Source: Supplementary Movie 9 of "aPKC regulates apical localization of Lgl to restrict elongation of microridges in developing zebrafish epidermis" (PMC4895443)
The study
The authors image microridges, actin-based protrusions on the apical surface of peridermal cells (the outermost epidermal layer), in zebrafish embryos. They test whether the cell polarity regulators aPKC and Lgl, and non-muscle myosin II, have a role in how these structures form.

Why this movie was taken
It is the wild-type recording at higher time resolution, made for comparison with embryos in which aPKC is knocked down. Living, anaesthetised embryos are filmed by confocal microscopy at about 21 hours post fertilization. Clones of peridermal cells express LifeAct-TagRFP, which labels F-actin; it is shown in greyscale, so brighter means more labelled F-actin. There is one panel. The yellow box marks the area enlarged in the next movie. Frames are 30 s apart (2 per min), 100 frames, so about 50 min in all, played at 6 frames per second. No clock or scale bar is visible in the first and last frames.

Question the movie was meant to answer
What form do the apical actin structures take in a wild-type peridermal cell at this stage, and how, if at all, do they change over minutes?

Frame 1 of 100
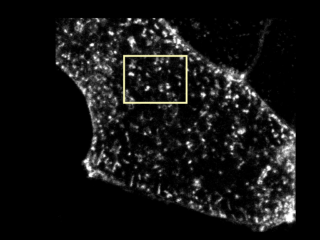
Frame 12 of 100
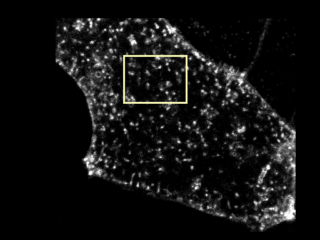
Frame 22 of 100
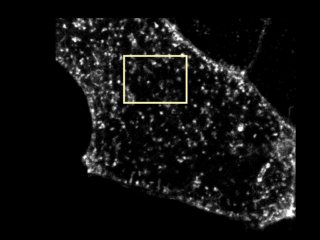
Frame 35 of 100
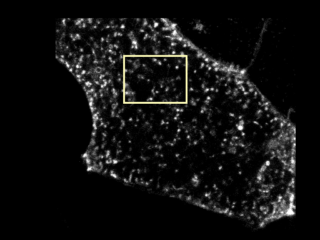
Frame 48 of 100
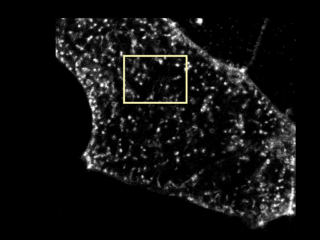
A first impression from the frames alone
The long rod looks like a hollow actin-coated tube that is lost from one end and leaves an expanding ring. Seen: two parallel F-actin lines with bright ends (frames 1-29). The cap nearer the lower border is lost first (frames 32-40), the shaft loosens into a band, and the remaining cap opens into a ring at frames 49-51. The ring looks wider, dimmer and more beaded by frames 88-100. Inference: at first the ring is about as wide as the rod, so both could be views of one hollow object, such as an actin-coated membrane tubule, fold or elongated vesicle, rather than a ridge or a row of pegs. Gradual widening with dimming would fit a fixed amount of actin spreading round a growing rim. The notes report the cap-to-ring change but neither the widening nor the tube reading.

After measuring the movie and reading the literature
Double-lined actin rod fades, leaving a ring
In one fish skin cell, a single short rod outlined by two parallel lines of actin fades over about 20 minutes and leaves a small actin ring about as wide as the rod, which dims at a nearly constant size instead of spreading outward.

What cannot be settled comes first: there is one rod in one cell, in one colour, without depth information. Whether it encloses a lumen, and why it disappears, is untested.

At 21 hours the outer skin cell carries scattered actin dots. Near its far border lies a straight rod drawn as two actin lines with a bright upper cap. The lines are 2.55-2.77 px apart in 10 of 10 sampled frames from 2 to 29. None of 300 other bright segments in the cell shows that spacing (2.4-3.0 px) with a clear central dip; yet the rod's own dip is shallow and passes the strict cut in only 3 of 10 frames. The lower end flares at frame 28 and is lost by about frame 45; the shaft fades along its length rather than from one end. The lines merge, and the surviving cap gains a dark centre from about frame 50.

The ring is real. From frame 53 its centre/rim ratio is 0.65-1.01 in 12 of 12 samples, where ordinary puncta have a first percentile of 1.01 (n = 150). Its 2.8 px diameter matches the wall spacing, the main support for one hollow object. Against this, radius alone is not diagnostic before the dark centre appears, since 11% of puncta fit a similar radius, and a flat loop or two rows of pegs could look the same.

The proposed expansion is not supported. Fitted radius is 1.35-1.47 px from frame 31 to 91. It rises to 1.55-1.60 px at 94-100, or 1.65-1.71 px with fixed blur, but a true 1.4 px ring at that brightness is read as 1.43-1.59 px and a neighbour touches the rim. A small late widening therefore remains possible. About 65% of the signal is lost meanwhile, so actin is not simply redistributed. Field-wide bleaching, defocus and saturation do not explain this; local z-movement could contribute.

No such rod was seen in 3 of 3 other independent movies, a weak negative because two are slow and my template was not specific. Rings without rods occur in this cell.

The source paper calls these structures stable punctae; Figures 1 and 4 and Supplementary Figure 1 show no such rod. The nearest paper opened, PMC8593688, has a two-peaked LifeAct shell around bacterial invaginations in cultured cells. What is left is a single, unreported periderm example of a known kind, ending in a ring. A membrane marker, external dye and z-stacks would decide.

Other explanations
1. Flat racetrack-shaped actin loop, or two parallel short rows of pegs: 35%. For: pegs and beaded clusters are common here; indistinguishable from a tube in one projection. Against: even spacing for about 14 min and a round ring of the same width left behind.
2. The ring is an independent structure at the rod's end: 10%. For: isolated rings occur without rods; one at (98,71) keeps R about 2.5 px at steady brightness over frames 3-39. Against: the cap tracks continuously into the ring.
3. Local focus change of this one object: 7%. For: no z-data. Against: neighbours stay sharp.
4. Sensory-axon sheath: 3%. PMC6450671 places zebrafish sheaths on basal cells, F-actin later than membrane markers and after 24 hpf.
5. What is inside (fluid, neighbour protrusion, particle or microbe) is not a separate rival and cannot be tested; nothing positively indicates a microbe.
6. The first reader's gradually expanding rim with a fixed amount of actin: not supported for frames 31-91; a small late widening (up to about 0.2 px in radius) is not excluded.

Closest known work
PMC8593688 (opened, passages) is the nearest: LifeAct shell around Listeria-induced membrane invaginations, two LifeAct peaks across an unlabelled interior, linear filaments along its axis. Same: two-walled actin outline in an epithelial cell. Differs: infected cultured cells. Left as possibly new: a comparable outline in a living periderm cell that fades and leaves a ring of constant size.
PMC7616836, PMC7614961 (abstracts only): actin cups and rings in macropinocytosis.
PMC10399049 (abstract only): actin at gap-junction plaque invagination.
PMC6704121 (opened, passages): vesicles at microridge bases; no hollow rod in passages returned.
PMC4309568 (opened, passages): microridge dynamics; no ring or tubule in passages returned.
PMC6450671 (opened, passages): F-actin-rich axon sheaths; basal cells, later stages.

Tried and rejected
Gradual expansion: not supported for frames 31-91; the same fit recovers larger synthetic rings, so it would have seen a change to 1.6 px or more at early brightness. Conserved actin: rejected, about 65% loss. Field-wide bleaching, defocus, saturation: rejected. Loss of the shaft from one end only: not supported. R alone as proof of a ring: rejected, since 11% of puncta give R 1.3-1.5; the dark centre is needed. First tracker jumped to a neighbour spot after frame 80 and was replaced by a masked fit. Template search for more rods is not specific. A check returned no output and was rerun as 41 and 42.

